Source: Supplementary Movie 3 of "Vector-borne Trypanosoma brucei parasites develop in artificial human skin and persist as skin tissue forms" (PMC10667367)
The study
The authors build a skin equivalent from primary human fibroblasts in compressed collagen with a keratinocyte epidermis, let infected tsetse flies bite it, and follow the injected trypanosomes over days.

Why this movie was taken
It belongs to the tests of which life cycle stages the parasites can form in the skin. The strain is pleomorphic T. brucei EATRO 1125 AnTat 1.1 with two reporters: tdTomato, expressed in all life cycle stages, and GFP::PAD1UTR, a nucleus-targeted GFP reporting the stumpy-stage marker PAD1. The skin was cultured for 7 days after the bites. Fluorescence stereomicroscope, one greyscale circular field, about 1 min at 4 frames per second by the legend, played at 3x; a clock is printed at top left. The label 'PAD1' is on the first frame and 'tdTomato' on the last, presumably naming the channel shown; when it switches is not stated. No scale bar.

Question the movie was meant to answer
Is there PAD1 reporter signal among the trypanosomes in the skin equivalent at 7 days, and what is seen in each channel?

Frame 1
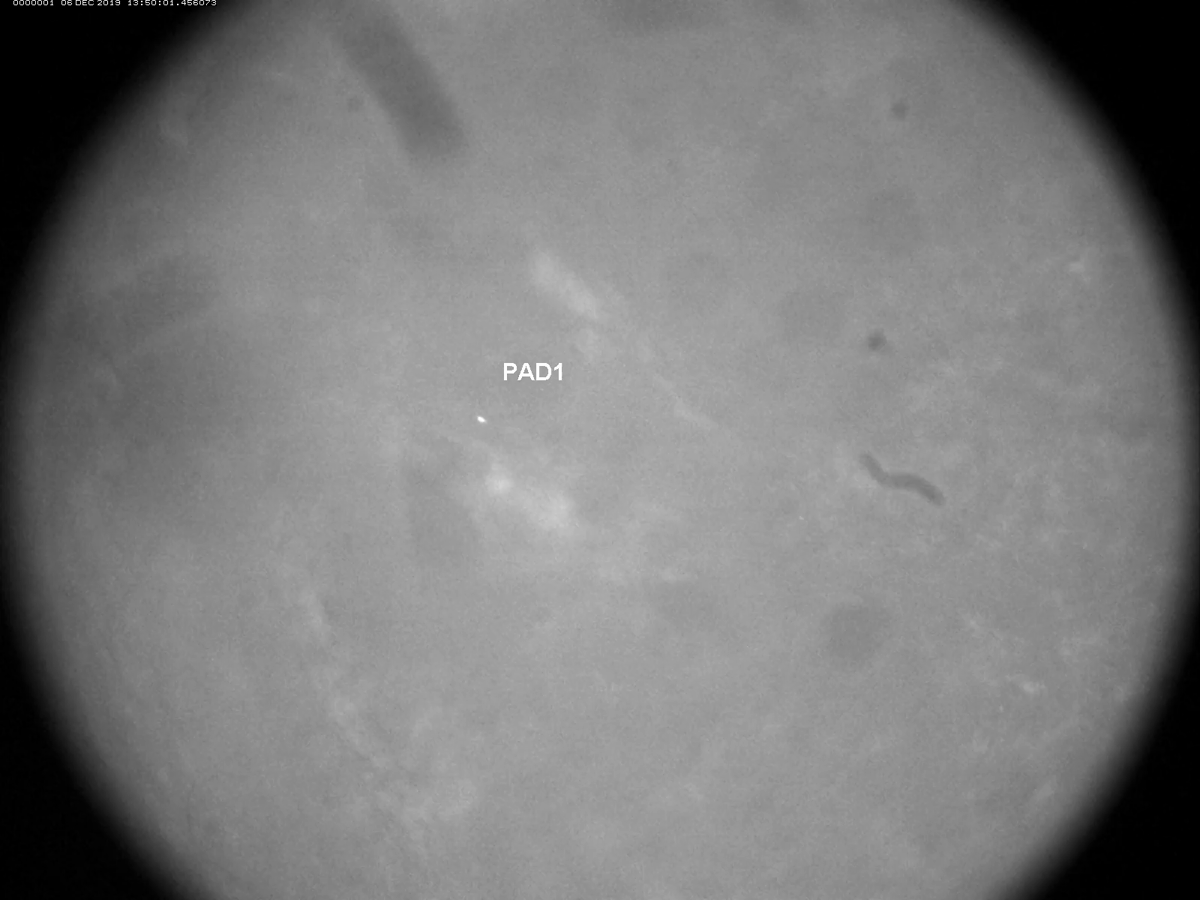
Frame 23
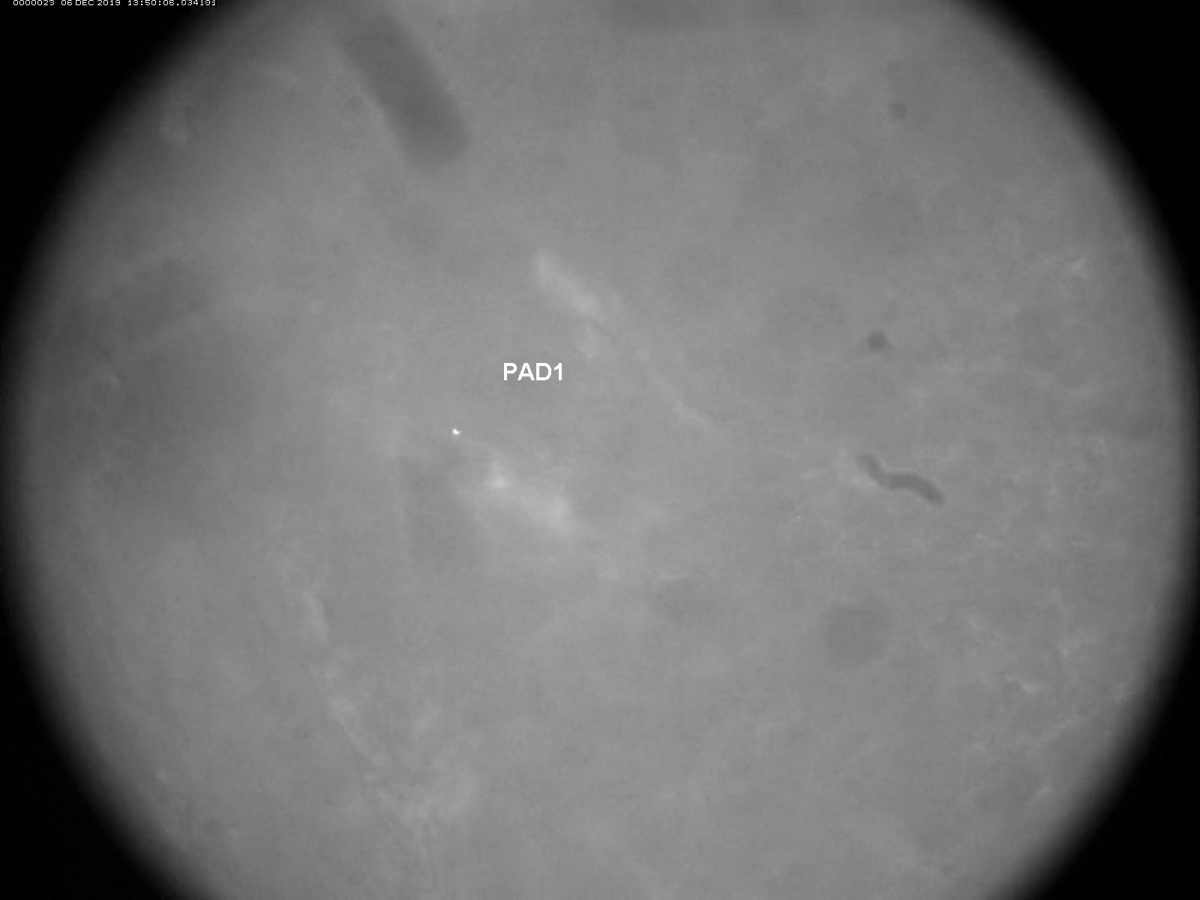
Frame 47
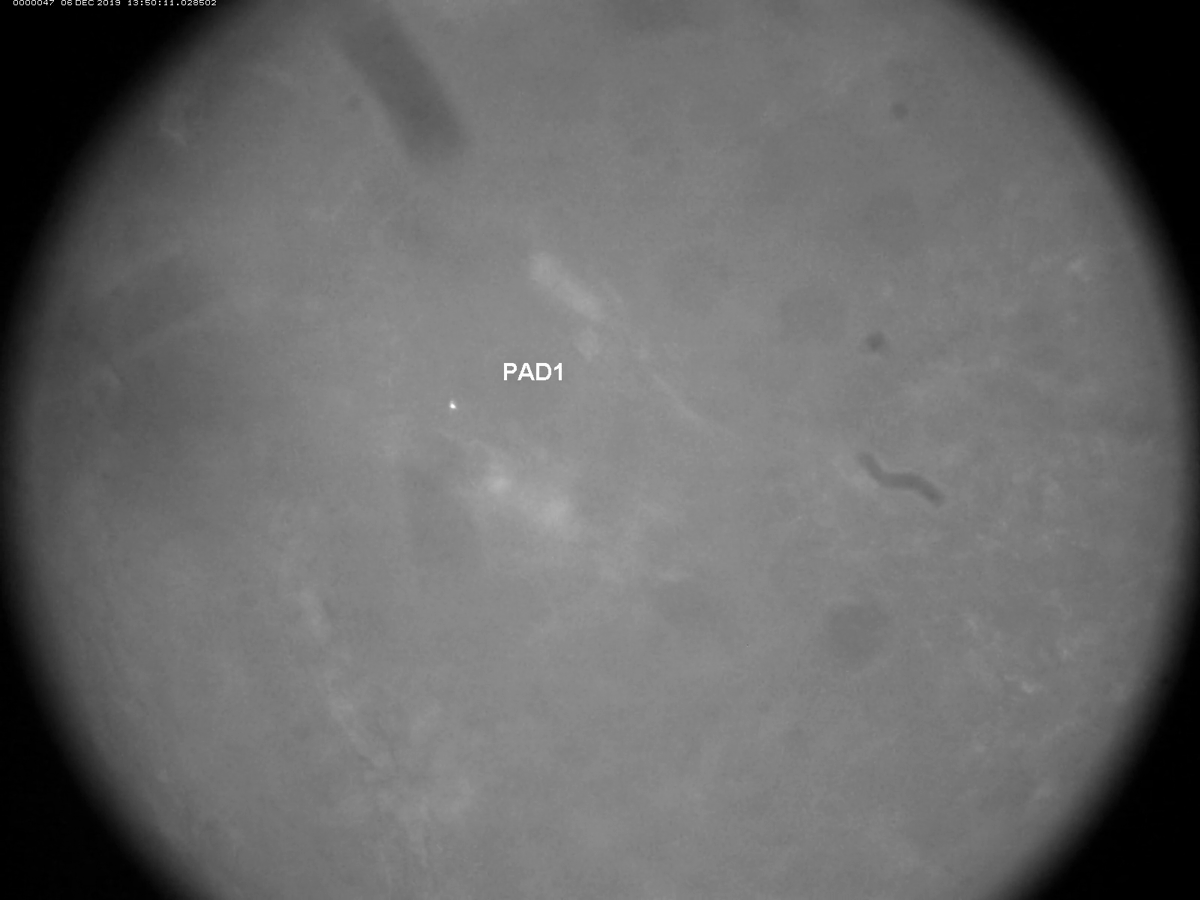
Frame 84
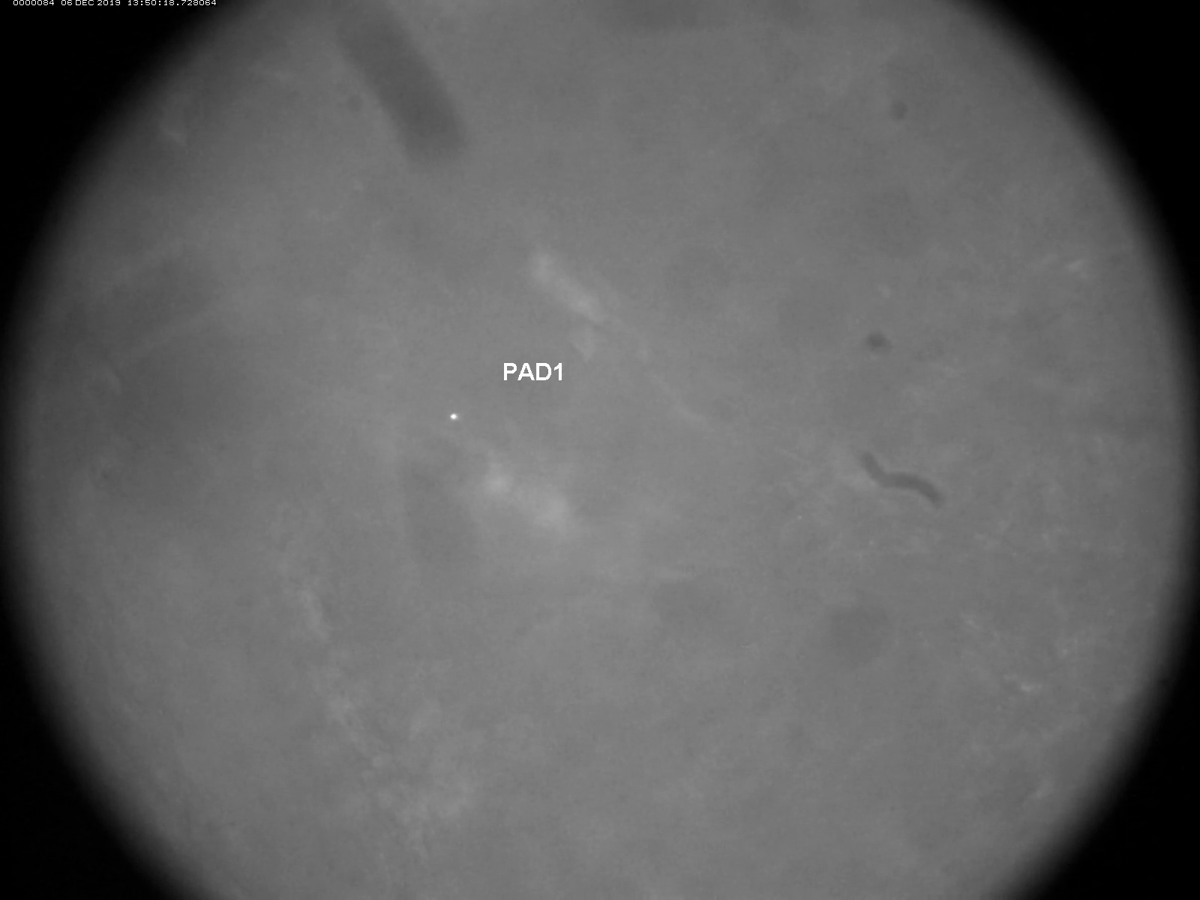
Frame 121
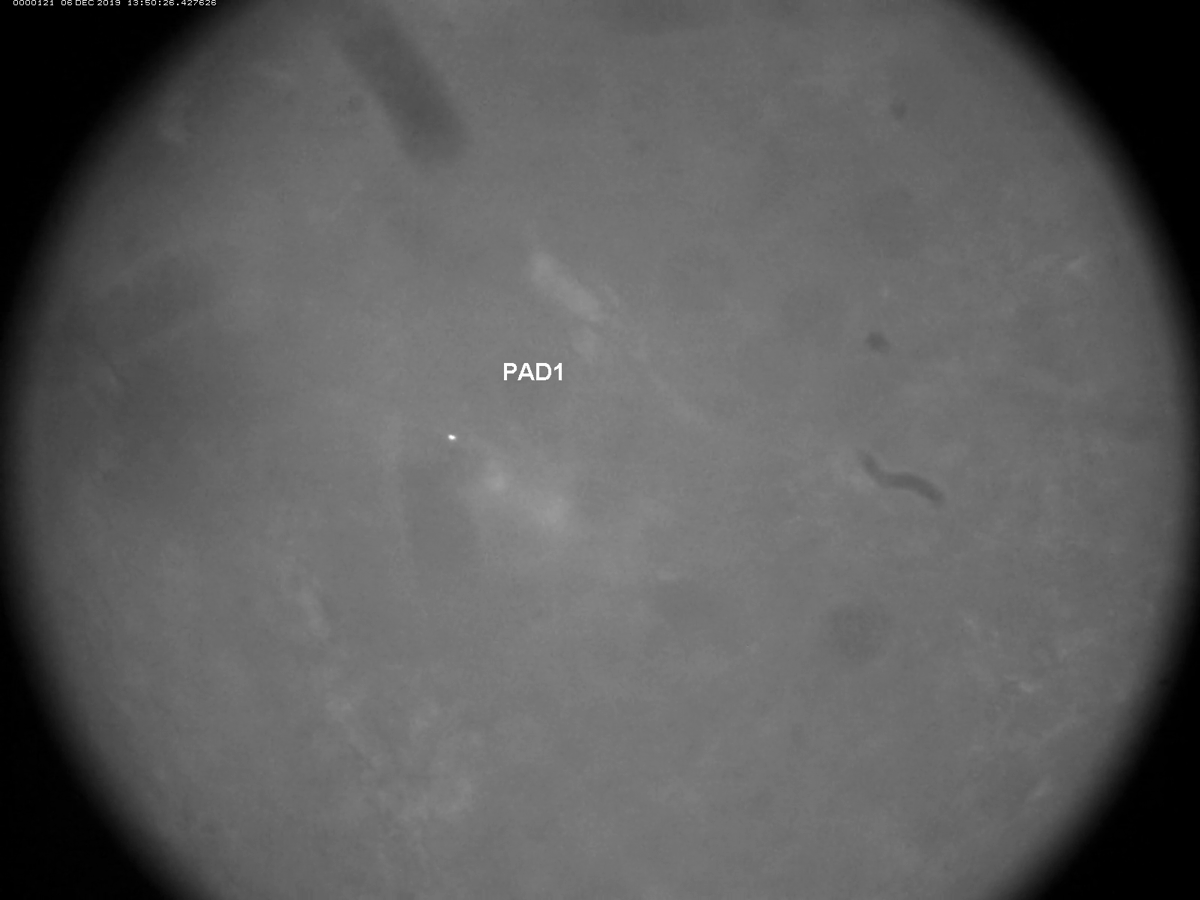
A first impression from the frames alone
One PAD1-reporter-positive nucleus among live neighbours with no detectable reporter. Frames: one bright, independently moving point is visible in the PAD1 period. After the switch, several tdTomato bodies that flex or travel occupy places where no PAD1 point was seen, including one only about a body length away. Known: stumpy commitment in blood and culture follows a shared density signal, and PAD1 expression can be regulated outside the classic stumpy state. Inference: with neighbours this close and so few cells, a signal shared across the field would not easily explain a strong response in one cell. The cell may have responded earlier, responded elsewhere, differ in sensitivity, or express PAD1 independently of density. One cell cannot choose among these.

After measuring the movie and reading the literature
One marker-positive parasite among negative neighbours in artificial skin
In one field of artificial human skin seven days after tsetse bites, a single moving trypanosome nucleus shows a transmission-stage reporter while 12 other parasite sites checked show none, which matches the under-0.1% rarity the authors already published and used to argue that skin parasites resist the usual crowding signal.

What cannot be tested comes first. The channels were filmed one after the other, there is no reporter-negative control, depth is unknown, and neither other movie has a PAD1 channel. Why one cell expresses the reporter is therefore outside this movie's reach.

What is seen is clear. One compact spot moves through all 147 PAD1 frames, at a band-pass signal of about 59-82 over noise of 0.87, without fading. It wanders 248 px in total but ends 16 px from its start, as the nucleus of a writhing, held cell would. Its last position falls on the overlapping tdTomato bodies in the next frame, and Supplementary Fig. 7a, apparently the same group mirrored, puts the positive nucleus on that cluster. Against this, only 52% of its track lies on the later tdTomato footprint.

Of 12 other tdTomato sites, none shows a spot beyond what empty areas give (p 0.09-0.96). A sharp copy of the real spot would have been found at 10% brightness at nine sites and 20% at three; a blurred one needs 30-50%. Only three sites clearly move and one probably does, so the claim of live negative neighbours rests on three or four. One of these, the bright body, is about 23 um away in projection (inference from the figure's scale bar). A dim partner inside the pair is not excluded. An earlier, too small null put one site just above its limit; the full null does not.

The first reader's argument is that a shared signal cannot easily explain one strong responder. This field alone cannot carry that: none of 12 is compatible with any positive rate up to about 22% (my calculation). The paper's numbers do better. It reports sporadic positives, under 0.1% at days 4 and 7, argues that skin forms should be resistant to stumpy induction or fail to secrete the enzymes, and tells reviewers that they exceed critical density without converting. The reader's inference is thus already the authors'.

For cause, three known routes remain: asynchronous response, a rare bloodstream-like cell, hinted at by equally rare AnTat1.1-positive cells, and a density-independent switch. Mouse skin also holds PAD1-positive and negative parasites together. The observation is real, the mechanism untested, and only the local distances are unreported. It belongs to the source paper and has low interest.

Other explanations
Rivals for the observation: (1) At least one tested neighbour is positive but dim or defocused, about 15%: for, sharp nuclei under 10-20% and blurred ones under 30-50% are missed, and a dim partner in the pair is open; against, 0 of 12 stand out and no large focus offset. (2) Debris, autofluorescence or tdTomato bleed-through, under 5%: against, independent motion, no fading, no spot at brighter tdTomato bodies, sits on a parasite; for, no reporter-negative control. (3) Spot belongs to the bright body, about 5%: against, distances and published overlay; for, 52% footprint overlap only. Rivals for cause, none tested here: (a) asynchronous response to a shared signal, about 40%: for, slender-to-stumpy change is asynchronous even under uniform induction, 72.5% PAD1-positive at 72 h; against, <0.1% at both days. (b) A rare bloodstream-like cell that responds where skin forms do not, about 35%: for, cells with bloodstream VSG AnTat1.1 are also rare at days 4 and 7 and injected pleomorphic bloodstream forms become stumpy in this skin; against, co-occurrence in one cell was never shown. (c) Density-independent switch such as VSG expression-site attenuation, about 10%: for, known with this reporter. (d) Other or undetermined, about 15%.

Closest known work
Nearest: PMC10667367 (source, opened): same rarity, probably the same cell, same argument. Left as new: only the local measurement (0 of 12 sites, one motile neighbour about 23 um away in projection), which adds no biology. PMC5065312 (opened): PAD1-positive and negative parasites mixed in mouse skin, 8-80% after IP injection, up to 38% after natural transmission; much higher share. PMC5398725 (opened): density-independent stumpy path with the same GFP:PAD1UTR reporter, in culture. PMC8421343 (opened): asynchronous differentiation under uniform induction. PMC12589498 (opened): stumpy-like transcriptomes at low parasitaemia in cattle, without surface PAD1. PMC13493832 (opened): glycerol-driven PAD1 reporter expression, density-independent, proposed for skin. PMC10589647 (abstract only): hierarchy of cell-cycle arrest in mice.

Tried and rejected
First tracker window caught the autofluorescent patch, tightened. An 82 at the bright body was leakage from the main spot, removed by masking. My first neighbour null used only every tenth frame, and one site (455,524) exceeded its 95th percentile, so my earlier statement that none did was wrong; the full 147-frame, same-shape null gives p 0.09-0.96 raw. Static subtraction could hide a motionless nucleus, so raw values are now primary. My earlier 'detected at 10%' held for 9 of 12 sites; 3 need 20%. Other transient spots in the field: none above 8.3. Could not score depth, division state or shape of the positive cell.

